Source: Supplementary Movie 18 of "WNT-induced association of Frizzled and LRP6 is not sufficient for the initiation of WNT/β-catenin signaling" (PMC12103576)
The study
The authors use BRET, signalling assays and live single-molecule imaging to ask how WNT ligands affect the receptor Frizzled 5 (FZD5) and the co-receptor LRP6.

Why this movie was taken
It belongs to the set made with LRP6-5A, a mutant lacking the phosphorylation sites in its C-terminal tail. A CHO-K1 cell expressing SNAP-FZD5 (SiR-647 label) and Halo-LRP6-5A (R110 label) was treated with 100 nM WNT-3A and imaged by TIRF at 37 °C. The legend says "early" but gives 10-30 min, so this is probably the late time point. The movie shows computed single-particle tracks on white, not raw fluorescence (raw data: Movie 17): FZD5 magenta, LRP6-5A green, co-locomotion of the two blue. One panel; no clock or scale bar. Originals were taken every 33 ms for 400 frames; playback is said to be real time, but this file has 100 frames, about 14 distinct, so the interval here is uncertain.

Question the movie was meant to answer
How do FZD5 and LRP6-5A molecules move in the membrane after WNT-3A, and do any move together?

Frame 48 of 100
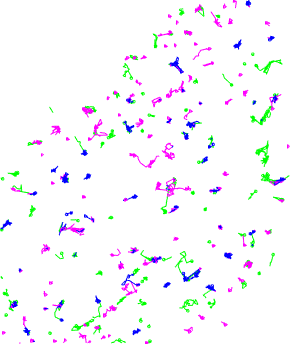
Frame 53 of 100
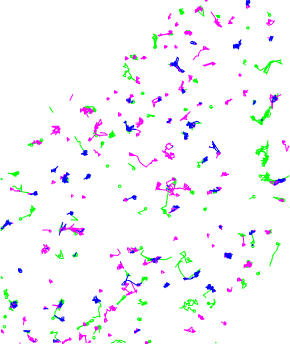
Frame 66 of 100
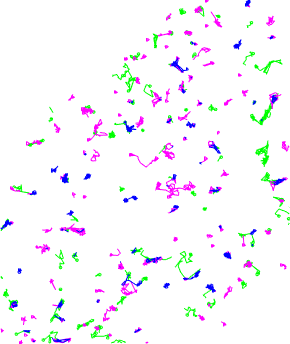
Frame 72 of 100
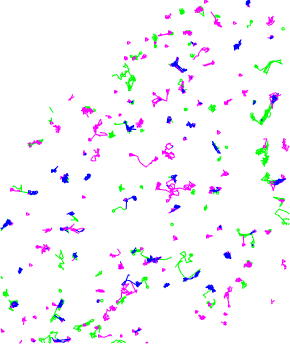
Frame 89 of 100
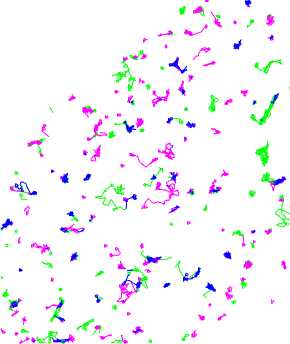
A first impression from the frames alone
LRP6-5A leaves a compact shared spot in one long step and then ranges widely, while FZD5 stays. Seen: at frame 67 a new limb leaves one of two adjacent shared spots. It continues as LRP6-5A alone at frames 69-73 and is a wide arc by frame 89, while FZD5 remains at the branch point. Earlier notes found that LRP6-5A fluorescence dropped at the old spot while FZD5 fluorescence did not, which argues against bleaching. Inference: the change from tight confinement to free movement coincides with loss of the partner. FZD5, or the compartment holding it, may therefore be the brake on LRP6-5A, with no need for the mutated phosphosites. This is one case, a swap with the neighbouring spot is possible, and the receptor names may be exchanged between this movie and the fluorescence movie.

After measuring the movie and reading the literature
Apparent receptor escape is probably a tracking mix-up
In the one event examined, a receptor track that seems to leap out of a shared spot and wander off is probably two molecules joined by the tracking software, because the wandering one was already visible beside the trapped one two frames before the trapped one went dark.

The reader saw an LRP6-5A track leave a tight spot shared with FZD5 in one long step and roam, while FZD5 stayed, and proposed FZD5 or its compartment as a brake. This is one event in one cell. The drawing is as described: a blue limb at frame 67, a green arc to 89, magenta left behind. Because it is the output of linking software, I aligned it with the fluorescence (Movie 17); frames match one to one.

The site is two shared spots 0.44 um apart. In the leaving channel the left spot falls from about 125 to 10 at frame 67, while the partner channel holds at 62 to 67. But at frames 65 and 66 a third spot already sits just below, while the left spot is at full strength. It moves 0.05 and then 0.18 um to become the roaming molecule; the drawn link needs 0.37 um.

I tested this reading. A spot this strong in two consecutive frames near the roaming molecule's first place occurred in 0 of 63 earlier frame pairs. If any nearby place counts it occurred in 2 of 63, both from one other passer-by. Simulated splits leave the left spot at 61 +/- 29, simulated arrivals at 141 +/- 33; the movie shows 159 and 182. A second molecule beside the first, followed by loss of the first, fits best: a mistaken link, about 75%.

Several things count against certainty. The third spot is dim, brief and has no visible source. A 0.37 um step is not beyond the later range (maximum 0.385 um). The left site's brightness fluctuates, and flexible fits leave some signal there after 66. The authors' track coordinates could not be examined. Why the spot went dark is untested.

The limb's blue colour is not evidence of shared travel, since Methods define colocalization within 150 nm. The names are also unsafe: green tracks lie on magenta fluorescence and the reverse, in 3 of 3 pairs opened. I could not tell which set is right, so the leaver may be FZD5.

The brake idea is not tested by this event. The paper already plots confinement and co-confinement of FZD5 and LRP6-5A without phosphosites (Fig 5); Figs 4 and 6 and Supp Fig 10 add no partings. EGFR escape from coated pits is a known relative. My population attempt agreed that colocalized receptors step less, but had too few partings to test release. I score the event low; the colour exchange is the useful by-product.

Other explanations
(1) Split, then the rest goes dark, about 10%. For: the paper reports clusters of 2-8; this spot was about twice as bright at frames 10-28. Against: no loss at 65-66, where a split should leave 61 +/- 29 and 159-182 was seen.
(2) True escape at 66-67 with an unrelated third spot, about 10%. For: old spot lost and new one followed in one frame; a 0.37 um step is within the largest later step, 0.385 um, so the step length alone does not rule it out. Against: third spot's place and continuity (0 of 63).
(3) Swap with the right-hand neighbour, or other, about 5%. Against: that spot keeps place and brightness over 66-68. For: an earlier line joining the pair shows links change at this site.
(4) FZD5 or its compartment as the brake: untested. Even in a true escape, partner loss and leaving the site coincide, and the receptor names are uncertain.

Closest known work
Nearest opened: PMC12103576 (source): same receptors and cells, co-confinement without phosphosites as population plots; no parting-aligned analysis.
PMC4648588 (passages opened): EGFR alternates between free, confined and immobile states and can escape clathrin-coated pits; same kind of switch, different receptor, not tied to partner loss.
PMC13419504 (abstract opening only): GPC3 switches between confined and free diffusion. PMC9307273 (abstract opening only): CCR5 motion states.
Left as new: nothing biological is established by this event. Four searches showed no paper measuring LRP6 release from FZD; a limited search.

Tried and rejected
Drift: partner and neighbour keep their places. Frame repeats: none.
Recurrent spot at raw (146.5, 75) as source of the third spot: about 0.9 um away and seen again at 67 and 69 beside the arc molecule; the source remains unknown.
Population test: median step was smaller when colocalized than not in all 3 movies and both channels, which agrees in direction with the reader's idea and with the paper's co-confinement; but pixel-locked, and partings gave no consistent rise afterwards. Not used either way.
Deciding from bleaching and background which colour is FZD5: inconclusive.

